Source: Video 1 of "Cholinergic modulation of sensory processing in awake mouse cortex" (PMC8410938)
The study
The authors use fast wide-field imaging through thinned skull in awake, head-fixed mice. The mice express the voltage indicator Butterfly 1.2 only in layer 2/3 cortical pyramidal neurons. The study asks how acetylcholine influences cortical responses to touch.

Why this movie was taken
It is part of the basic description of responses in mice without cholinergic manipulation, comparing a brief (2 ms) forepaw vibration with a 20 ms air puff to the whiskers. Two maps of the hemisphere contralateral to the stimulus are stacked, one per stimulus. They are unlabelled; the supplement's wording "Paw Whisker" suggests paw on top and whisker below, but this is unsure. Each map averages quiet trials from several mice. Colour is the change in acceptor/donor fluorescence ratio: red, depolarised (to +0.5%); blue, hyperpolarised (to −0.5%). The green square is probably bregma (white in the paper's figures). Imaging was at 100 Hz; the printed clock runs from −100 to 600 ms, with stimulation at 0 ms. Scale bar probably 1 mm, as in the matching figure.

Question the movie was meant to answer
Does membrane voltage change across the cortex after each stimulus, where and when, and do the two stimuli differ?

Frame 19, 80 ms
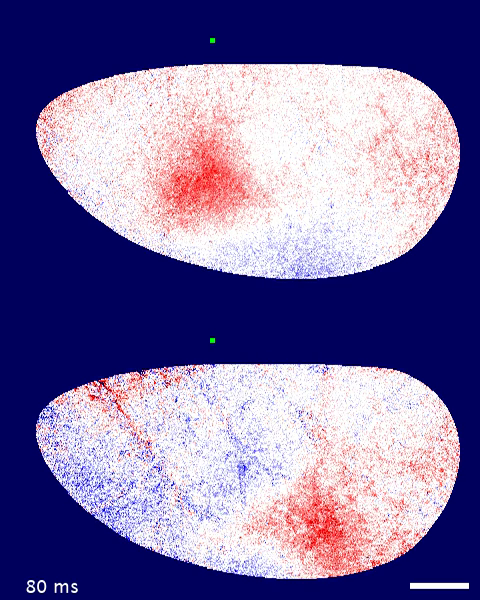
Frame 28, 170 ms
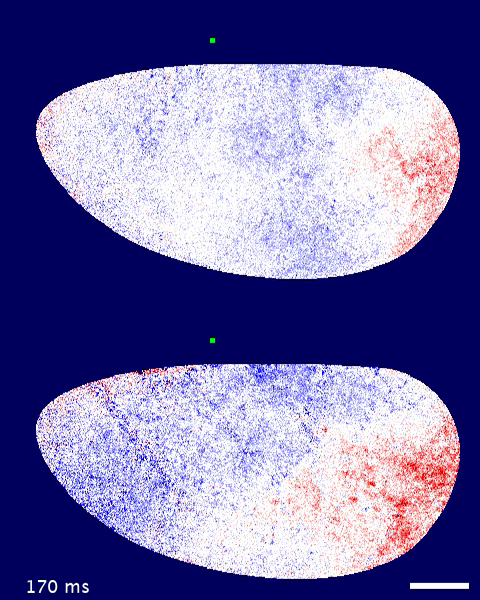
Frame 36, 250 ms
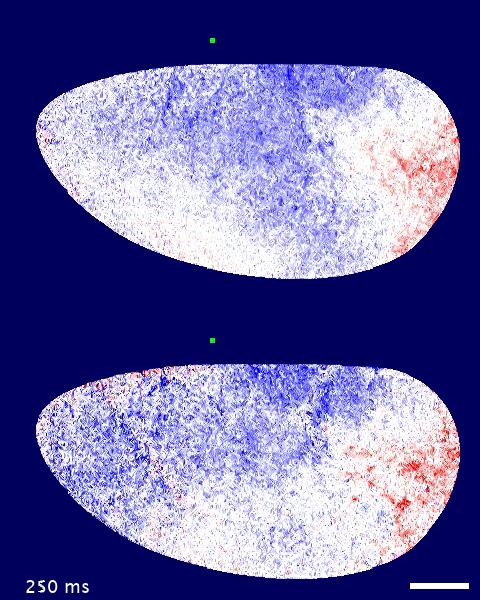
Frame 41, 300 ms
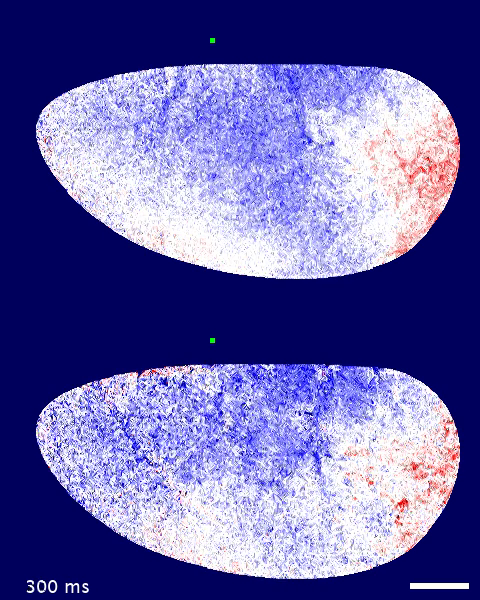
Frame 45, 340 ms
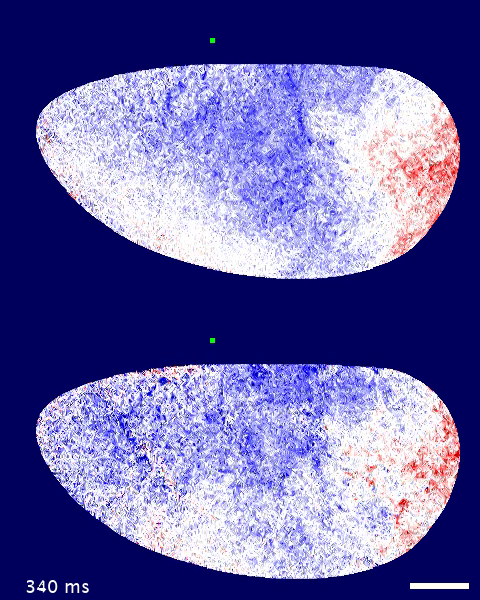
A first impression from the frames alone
The puff evokes a discrete, stationary hyperpolarised focus near limb cortex, separate from frontal negativity. Seen: by 80 ms a compact negative spot stands out in otherwise pale central cortex while barrel cortex is still depolarised. At 100 ms it is darker than its surroundings and remains recognisable in the same place at 120-220 ms and in many later frames, after the surrounding cortex turns negative. The notes describe broad central negativity but not this focus. Inference: whisker input may suppress a limb or trunk representation, a counterpart to posterolateral hyperpolarisation after paw touch, giving two-way suppression between body maps. A fixed vessel or one dominant animal is also possible.

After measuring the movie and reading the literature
Small blue spot may be sharpened by averaging
In one averaged movie, a whisker puff is followed for about 80 ms by a tiny extra-negative spot near the limb-touch areas; the broad hyperpolarisation of limb cortex is already in the paper, and the spot's tight shape may come from averaging a few mice with different masked vessels, which could not be tested.

What could not be tested comes first. Everything here rests on one group-average whisker map. The other two movies contain no whisker stimulus, and single mice are published only at 60 and 120 ms, either side of the event. Cause and reproducibility of the spot are therefore open.

What is seen: after a whisker puff, a compact negative spot appears in central cortex at 60-70 ms, while barrel cortex is still depolarised, and is strongest at 80-110 ms. None of 561 other positions in the map has so strong a local contrast (-0.256; next lowest -0.098), and this still holds at 120-150 ms. It keeps its place from 70 to 130 ms. Then it stops being exceptional: 18 of 561 positions match it at 160-220 ms and 74 to 127 later. A weak residue stays, but later dark patches usually lie about 0.5 mm medially. The reader's spot is real; its persistence to the last frame is not supported. After paw touch the same pixels are slightly negative relative to neighbours (-0.049, 6 of 561 as low), five times weaker, and 4 of 4 paw-only maps lack it.

By eye on the authors' outlines it lies at the lateral edge of hindlimb cortex beside forelimb cortex.

The biology proposed is largely in the paper. The authors state that forelimb and hindlimb cortex hyperpolarise after the puff, plot both, attribute curtailed early peaks to strong hyperpolarisation, and show that paired whisker and paw stimuli reduce each other. The spot is visible but unmentioned at 90 ms in Fig. 1e.

Its tight shape is less secure. Vessels were masked per mouse and pixels averaged unsmoothed; four of ten mice supply 41 of 52 trials. At 120 ms 3 of these 4 have broad or patchy limb negativity and 0 of 4 an equally compact spot. Vessel branches of the largest contributor pass near the site, arms extend along a noisy line, and fine signal weakly follows baseline noise (r=-0.27, beyond 208 shifted controls). Averaging different animals at neighbouring pixels is thus my preferred explanation (55%), by inference. Against it, core noise is only at the 70th percentile, and contrast at 60-70 ms is lower than mouse differences then would suggest. A patch in one mouse (17160M), a true focus, or a vessel signal (the arms covary with the spot, r=0.61) remain possible.

Verdict: a brief real feature of this average, riding on a reported limb hyperpolarisation. Deciding test: per-mouse maps at 90-100 ms with masks, or an average over pixels present in every mouse.

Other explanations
1) One dominant mouse with a real local patch (about 20%). For: 1 of 4 main mice, 17160M, has a pale/negative patch ~0.3 mm from the site at 60 and 120 ms. Against: it looks larger than the spot. 2) A reproducible discrete inhibitory focus at the S1HL/S1FL edge (about 15%). For: transient course, 0 of 561 other positions as strong, place on the authors' outline. Against: 0 of 4 main mice shows it at 60 or 120 ms; no map at 80-110 ms. 3) Vessel motion or blood signal (about 10%). For: vessel-like arms, whose contrast correlates r=0.61 with the spot; a frontal vessel reddens at 50-80 ms; a weak negative at the same pixels after paw (6 of 561). Against: no correlation with the frontal vessel (r=-0.10). Supplementary Fig. 1b shows non-expressing mice without a response, but only a noisy 60 ms map, which cannot exclude a small spot at 90 ms. Unlikely: chance (0 of 561; odd/even-frame pattern r=0.75) and constant local gain (core/ring ratio falls from about 4 at 80 ms to about 1.2 late), though the weak paw residue leaves a small static part possible. Undetected movement is not excluded; trials above the authors' threshold give broad red, not a blue spot.

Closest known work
Nearest: PMC8410938 (source, opened): same movie data; S1HL and S1FL hyperpolarise after the puff, with reciprocal paw-whisker suppression. What differs: whole-area description, no focus. PMC6086870 (opened, passages only): awake Butterfly imaging, puff-evoked sequential hyperpolarisation over restricted motor and sensory regions, mainly described ipsilaterally and in all-layer pyramidal cells; no limb focus in the passages read. PMC3389675 and PMC3400596 (title/abstract openings only): surround suppression review; rat paw dye maps. What is left as new: only the ~0.2 mm, 70-150 ms shape of the negativity in one average, cause unknown.

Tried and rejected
Rejected: chance; exceptional focus persisting to 600 ms; simple constant gain; locking to the frontal vessel. Withdrawn from my first draft: 'about thirty baseline SDs', since contrast varies up to 0.04 per window after the stimulus and the 561-position comparison is fairer; and 'no extra negativity after paw', since there is a weak one. Width was corrected to about 0.2 mm with a skirt. Not possible: simulating mask averaging, per-mouse maps at 90 ms, donor/acceptor channels. First per-frame script failed and was rerun.

